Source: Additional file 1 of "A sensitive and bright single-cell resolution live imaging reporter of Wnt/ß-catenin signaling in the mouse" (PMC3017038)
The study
The authors made a transgenic mouse strain, TCF/Lef:H2B-GFP, in which six TCF/Lef response elements and an hsp68 minimal promoter drive a histone H2B-GFP fusion. They describe where the reporter is expressed in embryos and postnatal tissues, and test its use for live imaging of single cells.

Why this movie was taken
To film the reporter live in early postimplantation embryos. A litter from a hemizygous TCF/Lef:H2B-GFP x wild-type (ICR) cross was dissected at E5.5 and cultured under the microscope; the embryos varied somewhat in stage, and half carried the transgene. Green is H2B-GFP, which binds chromatin and so marks nuclei; it reports current or recent Wnt/β-catenin signalling, since the protein can persist. There is no other marker. Frames are rendered from spinning disc confocal stacks (10-20 planes, 3-4 µm apart), taken about every 15-16 min for 9 h 46 min (37 frames). A single field holds several embryos; clock and 30 µm scale bar lower left, time colour bar lower right.

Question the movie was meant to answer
Which cells of the early embryo show reporter signal, how strong is it from cell to cell, and how do the signal and the labelled cells behave over time?

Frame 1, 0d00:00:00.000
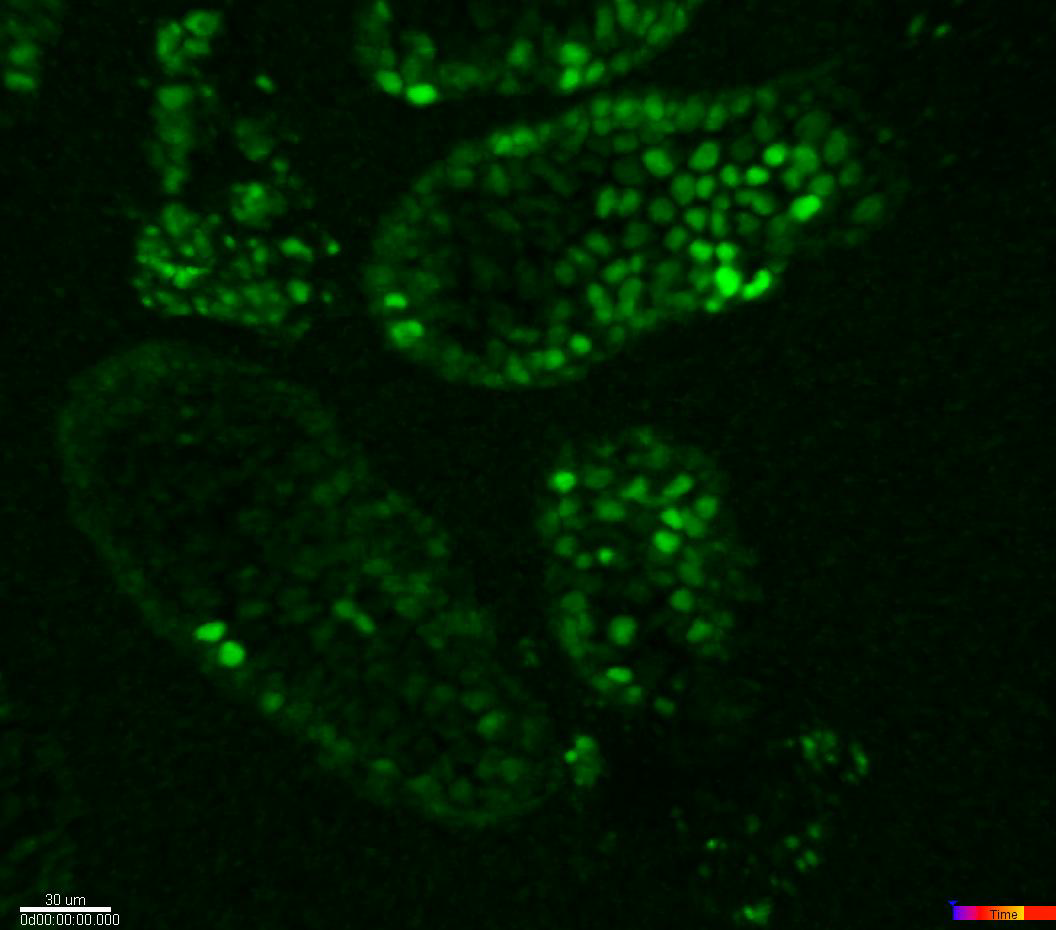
These are mouse egg cylinders at about E5.5, a day or less before gastrulation. From other work, each is a cup of epiblast, the future fetus, continuous with extraembryonic ectoderm and wrapped in a single layer of visceral endoderm. Wnt ligands stabilise β-catenin, which enters the nucleus and activates TCF/Lef targets. This signalling helps set up the anterior-posterior axis and later the primitive streak, while anterior visceral endoderm secretes antagonists such as Dkk1. Here active TCF/Lef sites drive H2B-GFP, which stays on chromatin, so each nucleus keeps a record of recent signalling and the cell can be followed.

Reporter output already differs between embryos and between neighbouring cells. In the brightest whole embryo, crowded, strongly labelled nuclei fill one half, while the other has a labelled outer layer, probably visceral endoderm, around a dim interior. The large neighbour is mostly faint but carries two very bright adjacent nuclei at its edge, possibly sister cells. Its faint nuclei could mean weak signalling, early reporter build-up or partly autofluorescence. The smallest embryo is a patchwork of strong and weak nuclei. The speckled clumps are probably detached or dying tissue. Without a lineage marker, tissue identity and axis remain inferred; the time series can test whether these differences persist, spread or pass to daughters.

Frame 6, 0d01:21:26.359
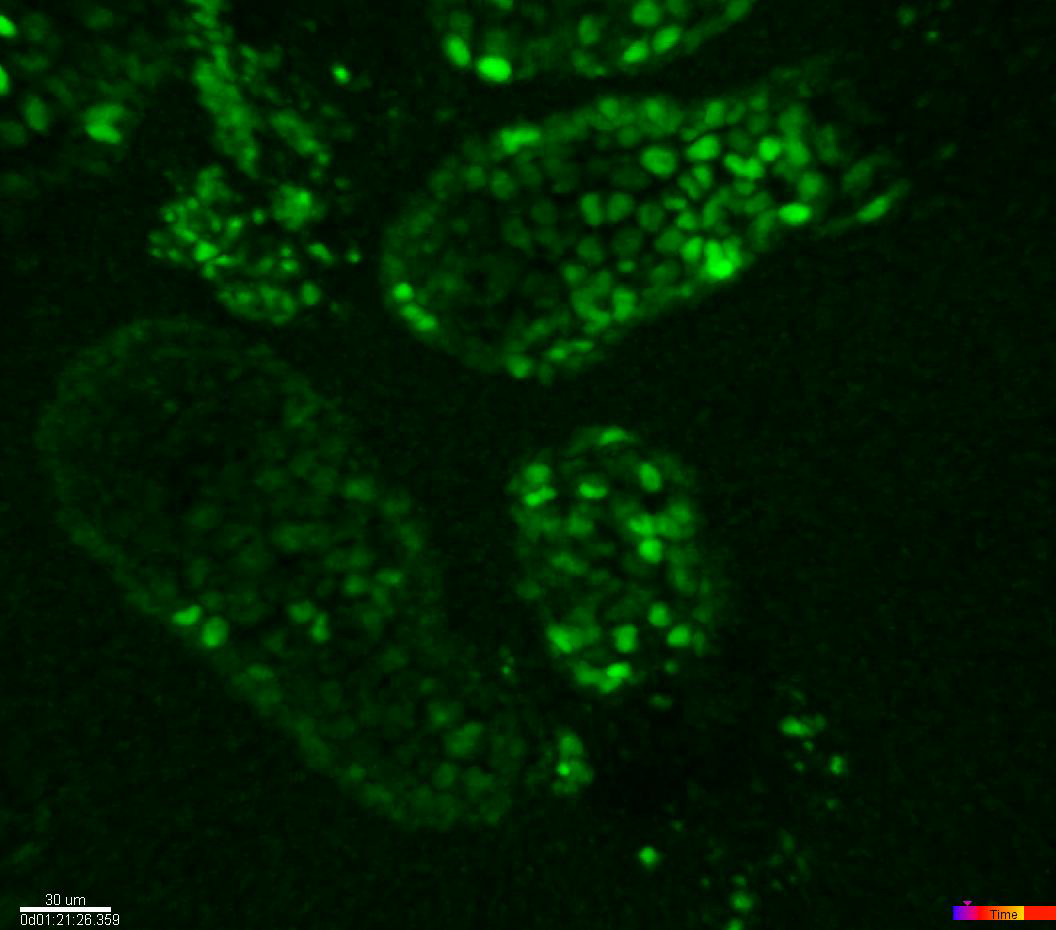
Each embryo keeps its own pattern of Wnt reporter output over these 81 minutes, as expected when a stable histone fusion records past signalling. In the brightest embryo the strongly labelled half stays strong, and its brightest nuclei remain clustered at one flank. More moderately labelled nuclei now show toward the dim interior, but they emerge as the embryo shifts, so a different depth in view is as likely as new reporter expression. Nothing shows signalling spreading from cell to cell.

The bright pair in the large embryo stays together at its edge without dividing. Both nuclei look dimmer, more likely through focus or bleaching than loss of signalling, since H2B-GFP should outlast this interval. In the middle of that embryo, two narrow, touching bodies about 8 µm apart at the start round up into separate nuclei by 49 min. They could be sisters rebuilding nuclei after a division, or squeezed neighbours; the companion tracking movie of this study follows both as visceral endoderm cells, so this mid-embryo pair probably lies in the surface layer. The smallest embryo's nuclei change neighbours and its labelled rim becomes clearer; turning of the whole embryo and local cell rearrangement could both contribute. Strong and weak cells still intermingle there.

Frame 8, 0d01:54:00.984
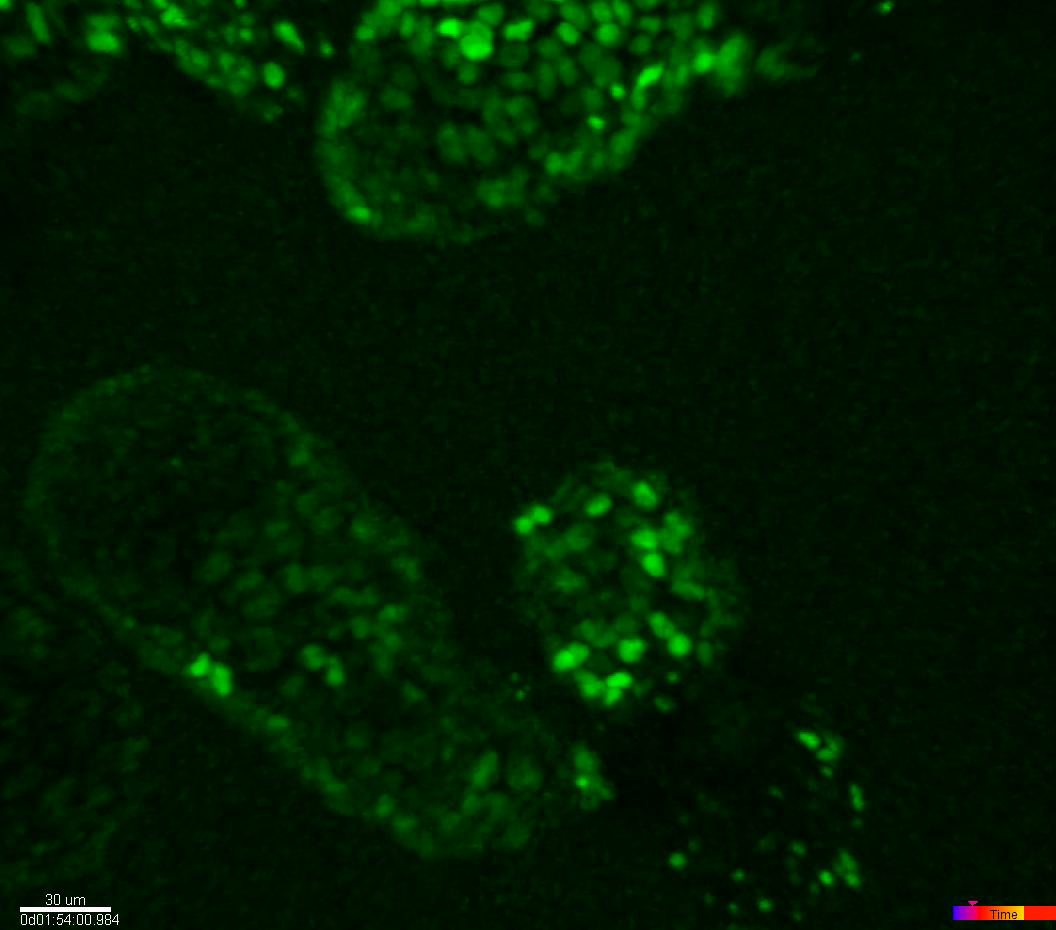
Reporter output stays a cell-by-cell property over these 33 minutes, while the embryos themselves move. The brightest embryo shifts several tens of micrometres and seems to roll: its cluster of very bright nuclei on one flank disappears from view, and others appear on the opposite flank and in the interior within one 16-minute interval. That is too fast for H2B-GFP to be made or lost across so many cells, so I would no longer treat the bright flank as a fixed side of the embryo. In the same embryo a round nucleus with ring-like chromatin at 1 h 38 min is replaced by two small, very bright bodies about 12 µm apart at 1 h 54 min, near its expected position. This is probably prometaphase followed by chromosome segregation, although the rolling makes the link uncertain.

In the large embryo, the bright edge pair regains its intensity and the two nuclei move closer together, so focus explains the earlier dimming better than bleaching. The weaker mid-embryo pair remains two distinct nuclei. In the smallest embryo, two bright rim nuclei reorient relative to each other while most strong nuclei keep their neighbours, suggesting local cell movement or slight tilting rather than wholesale mixing.

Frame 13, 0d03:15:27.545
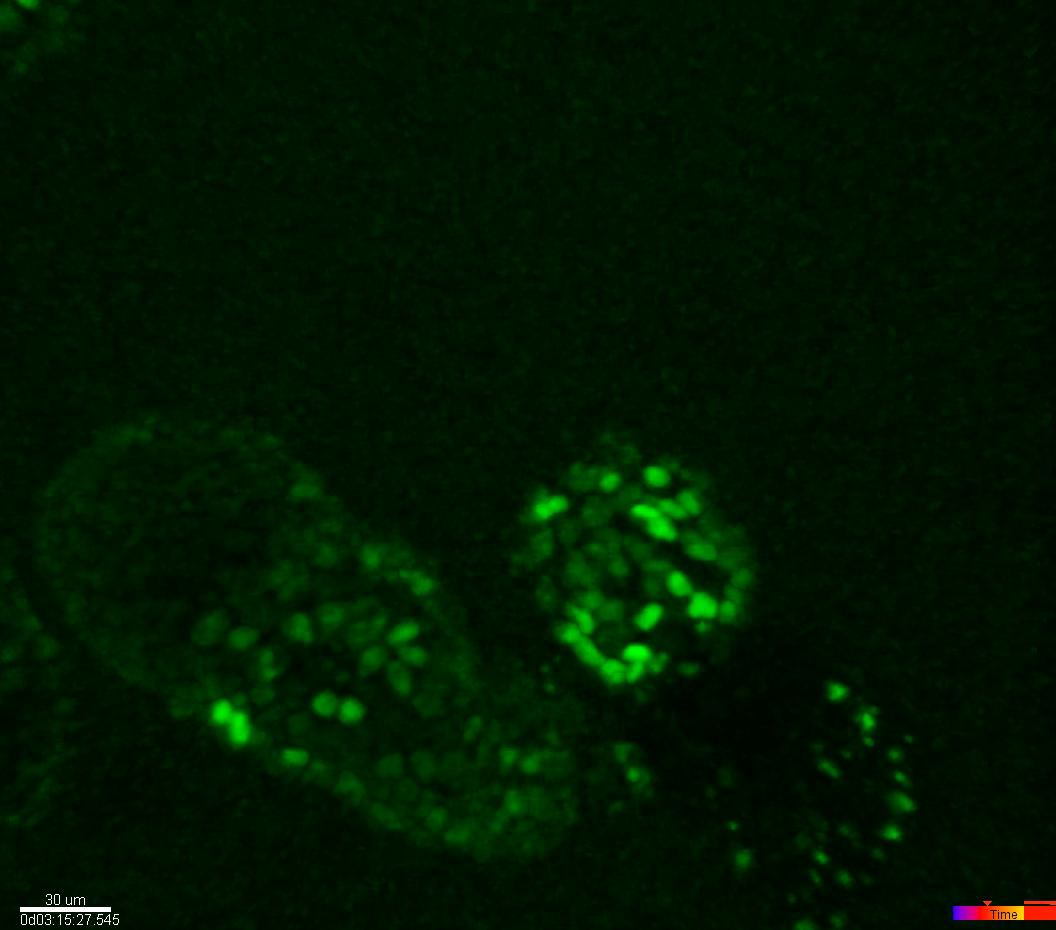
The large embryo's cells keep proliferating while holding a regional reporter pattern. In its narrower half, a compact, very bright bar at 2 h 43 min gives way by 2 h 59 min to two short parallel bars about 8-9 µm apart, and both bodies are still there 16 minutes later. This fits a metaphase plate followed by separating chromosome sets, with the histone label passing to both daughters. The mid-embryo pair stays together, round and similarly bright, as sisters would; the bright edge pair still has not divided.

Mid-embryo nuclei stand out more sharply around a dark gap. The gap contains a few very dim nuclei, so it may be a weakly labelled stretch of surface tissue rather than the proamniotic cavity. Focus or tilt could explain the clearer nuclei as well as reporter build-up; the domed end stays almost unlabelled.

In the smallest embryo, strong elongated nuclei now line part of the rim around rounder, weaker ones, suggesting an outer visceral endoderm layer, though strong cells also lie inside. The brightest embryo drifts out of the field by 2 h 27 min, so its loss is not falling Wnt signalling.

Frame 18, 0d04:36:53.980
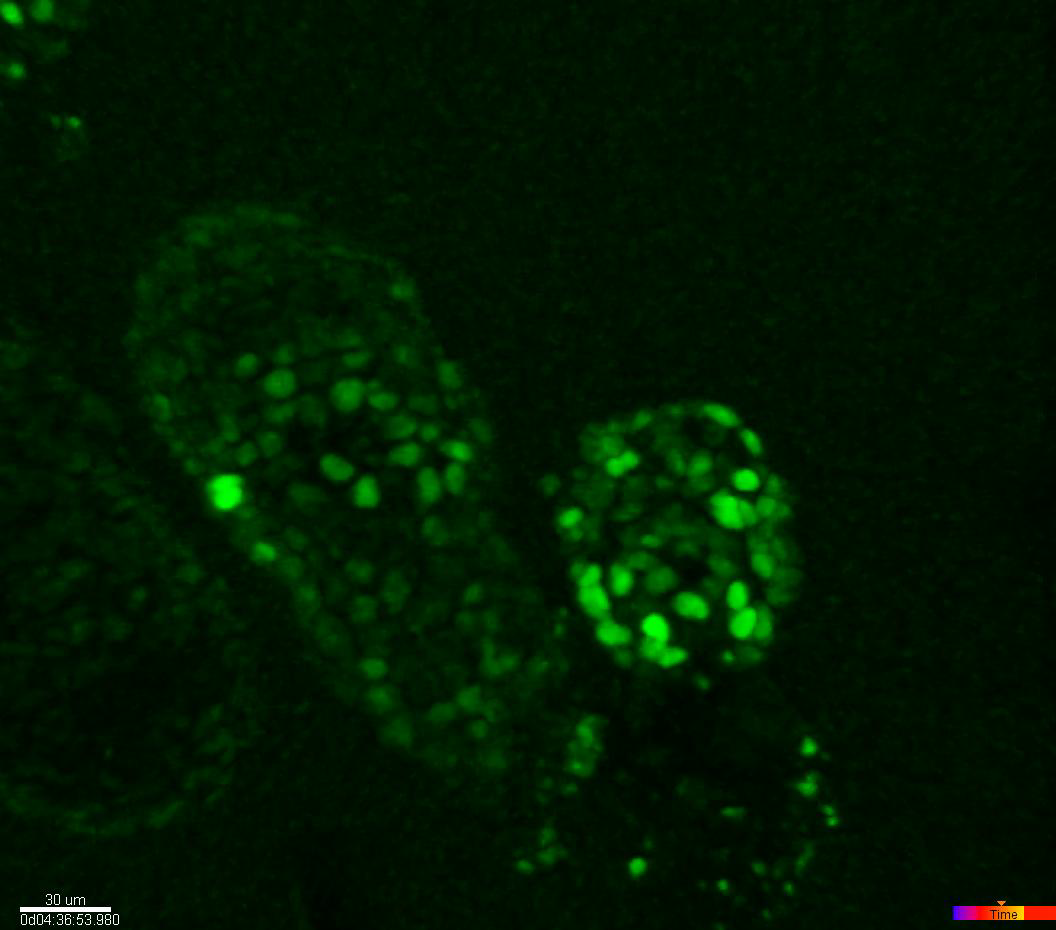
A labelled cell divides at the border between the large embryo's reporter-rich middle and its domed end. An oval nucleus there becomes a thin, bent bar at 3 h 32 min, and by 3 h 48 min two bodies lie about 11 µm apart and stay apart, as expected for metaphase followed by segregation. The same middle region also gains signal: nuclei followed individually become about 40% brighter over this interval, while the strongest nuclei of the smallest embryo hardly change. Reporter build-up is therefore plausible, although movement of these cells toward the viewed surface could contribute.

The whole cylinder swings and tilts, most sharply in the last 16 minutes. Its very bright edge pair closes into one compact spot, probably one nucleus lining up in front of the other, since cell fusion is not expected here. The mid-embryo pair's spacing grows from about 9 to 13 µm, consistent with sisters moving apart, though tilt could contribute. Faint nuclei now show in the domed end, so my earlier "almost unlabelled" depended partly on viewing depth.

In the smallest embryo, flattened labelled nuclei come into view around the rim from about 4 h, strengthening the case for an enveloping visceral endoderm. The uniformly faint embryo entering beside them may be non-transgenic, showing mostly autofluorescence.

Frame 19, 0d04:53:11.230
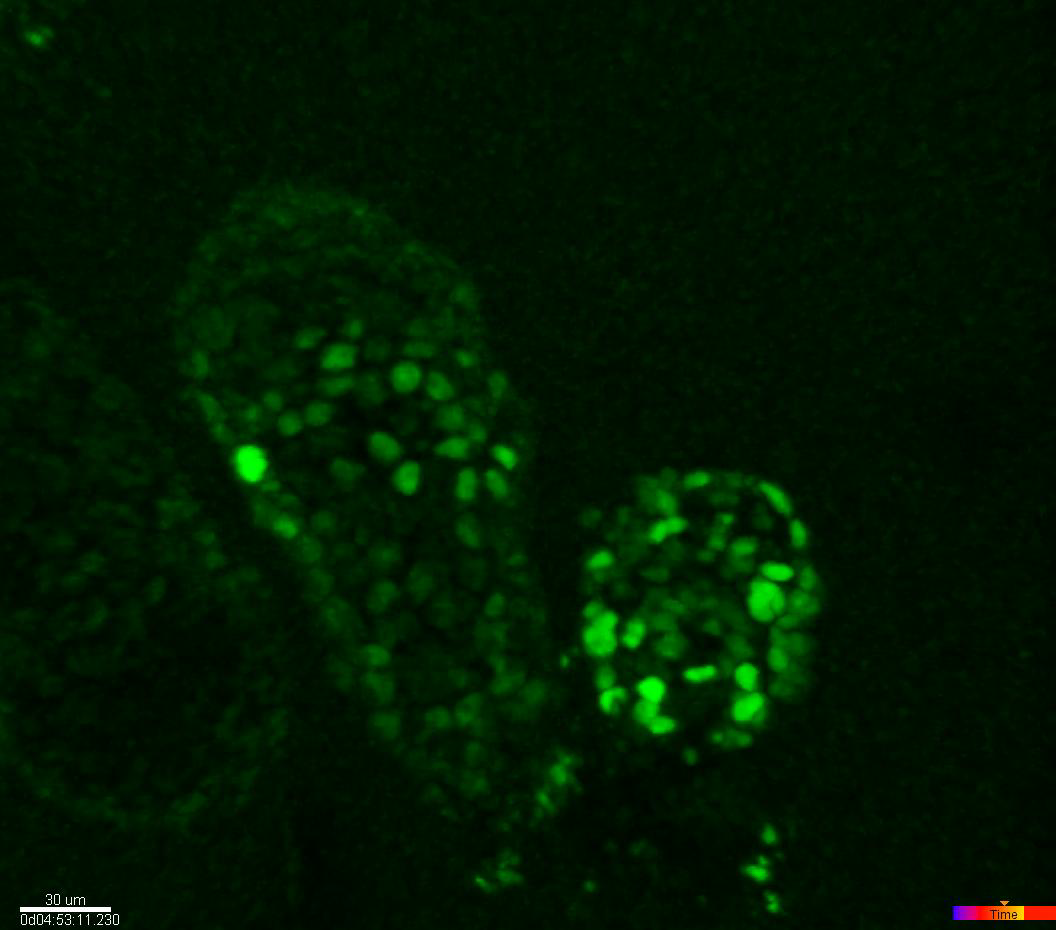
Cells in the smallest embryo are dividing while they still carry the Wnt reporter. One strong interior nucleus, an oval about 11 by 9 µm, becomes a sharp bar about 10 by 4 µm with dark space around it. This fits chromosomes aligned in a metaphase plate seen edge-on, inside a rounded mitotic cell. Nearby strong nuclei keep their relative positions, so tilt alone is unlikely to explain it. A lower-rim nucleus turns into a crescent, possibly an oblique prometaphase ring, though dying chromatin could look similar. A round nucleus near the opposite rim also flattens, but less convincingly. Separation into daughters would confirm division; none is visible yet.

Because H2B-GFP stays on condensed chromosomes, daughters should inherit the label, so bright sisters need not be signalling now. The embryo drifts about 25 µm, yet its mix of strong and weak cells persists. The large embryo swings almost as a unit: its mid-embryo pair stays about 13 µm apart and its bright edge spot remains compact.

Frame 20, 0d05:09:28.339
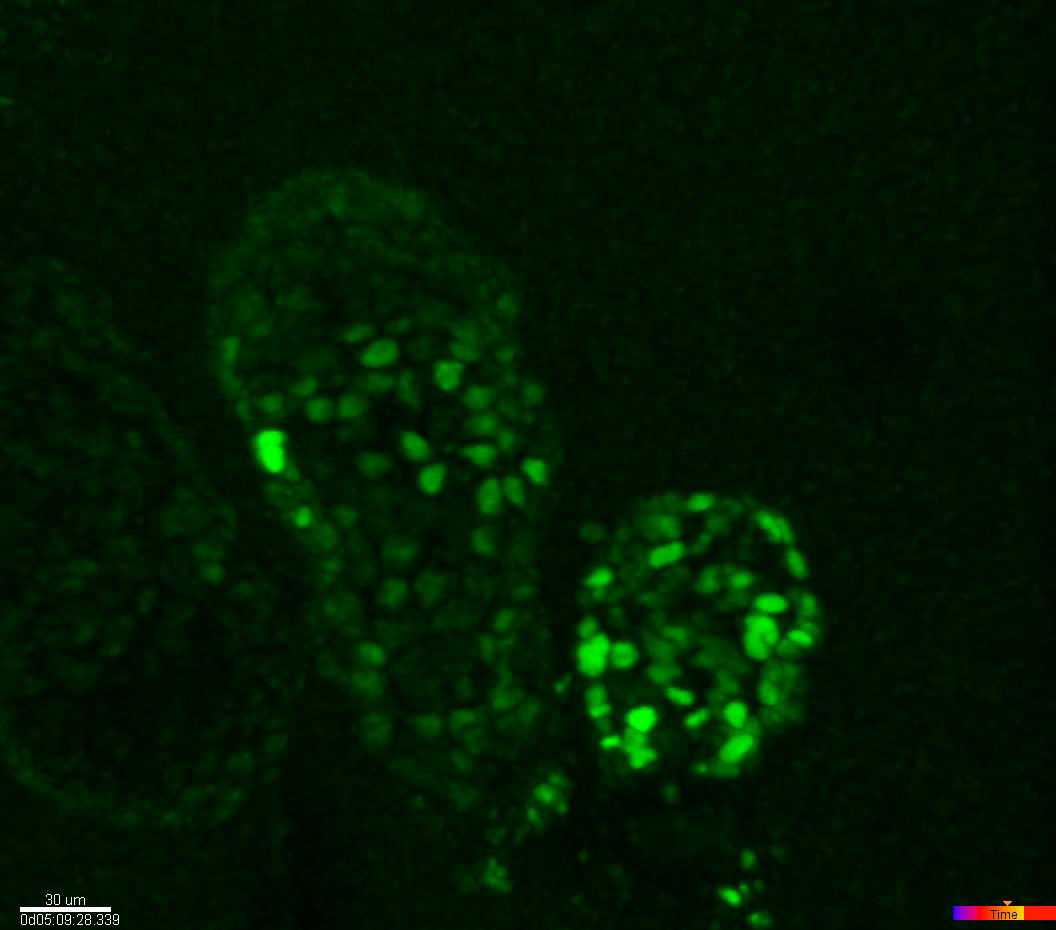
A cell in the smallest embryo completes chromosome segregation, confirming the metaphase reading. Its single interior chromatin plate gives way to two short bars about 9 µm apart, separated mainly across the old plate's long axis, as expected in anaphase or telophase. Both bars remain strongly labelled, so each daughter inherits H2B-GFP whether or not it is receiving Wnt signal now. The crescent on the lower rim is also replaced by two bright bars, roughly 11 µm apart on either side of its expected position. That favours division over death, though crowding makes it less certain. Spindle forces can separate chromosomes within minutes, so the 16-minute interval skips the separation itself.

Around these cells, strong and weak neighbours largely keep their arrangement. In the large embryo, the bright edge spot lengthens again, supporting two overlapping nuclei turned by the embryo's movement, and the mid-embryo pair holds its spacing. One formerly round mid-embryo nucleus turns angular and uneven, possibly condensing before mitosis.

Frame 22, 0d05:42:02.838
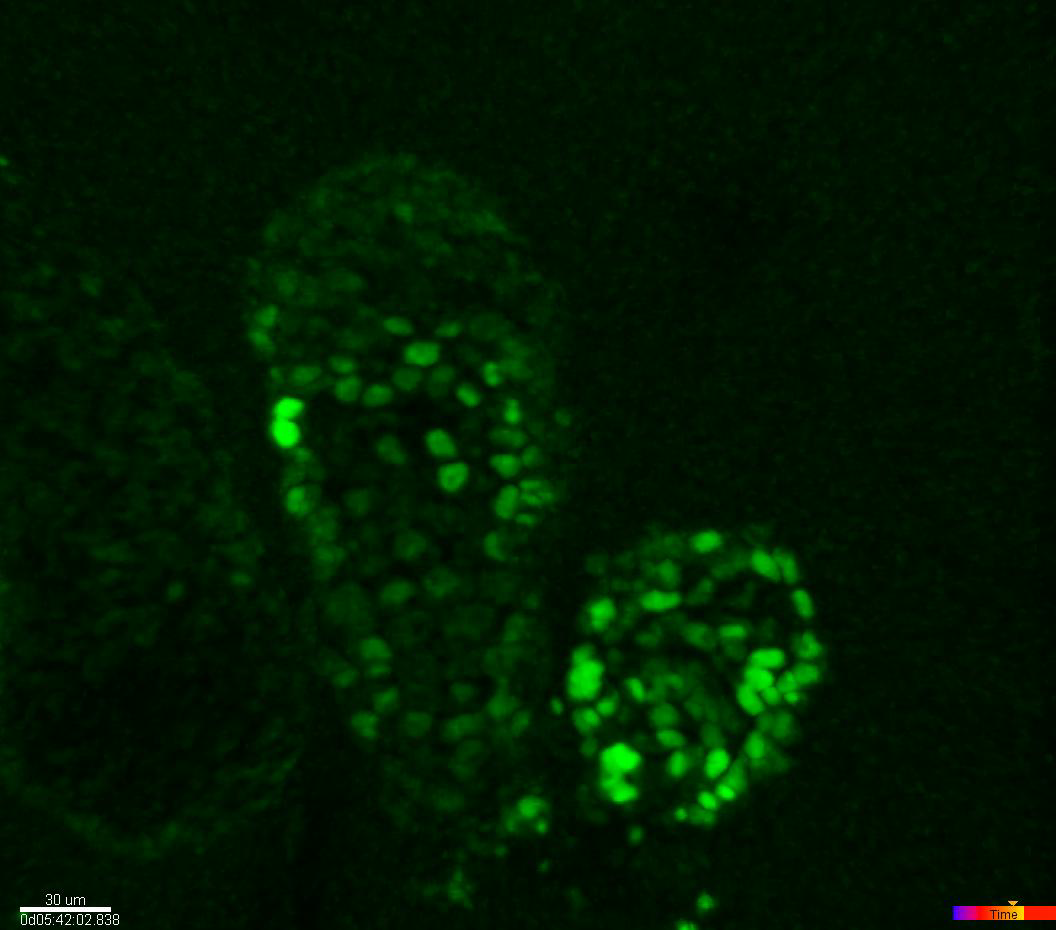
A reporter-positive cell in the large embryo's middle region completes division, so proliferation runs alongside Wnt reporting in both clearly labelled embryos. The nucleus I suspected was condensing gives way at 5 h 26 min to two short, sharp parallel bars about 8 µm apart, as in anaphase or telophase. By 5 h 42 min two broader, rounder nuclei lie about 11 µm apart, so the daughters are probably decondensing their chromatin. Both keep similar label, which shows inheritance of H2B-GFP rather than fresh signalling in either. On the flank opposite the bright edge pair, another nucleus compacts into a bar at 5 h 26 min and is replaced by parallel streaks at 5 h 42 min, possibly a further segregation.

The smallest embryo also divides again, at its rim: an elongated nucleus sharpens into a bright plate at 5 h 26 min, and by 5 h 42 min two parallel bars lie about 7 µm apart across the plate's long axis. Its earlier interior daughters are broader and still adjacent, and its strong rim clusters persist.

The large embryo's bright edge spot opens into two rounded nuclei about 8 µm apart. Their return as a pair, without mitotic bars, again favours overlap over fusion or a new division. The mid-embryo pair keeps its spacing.

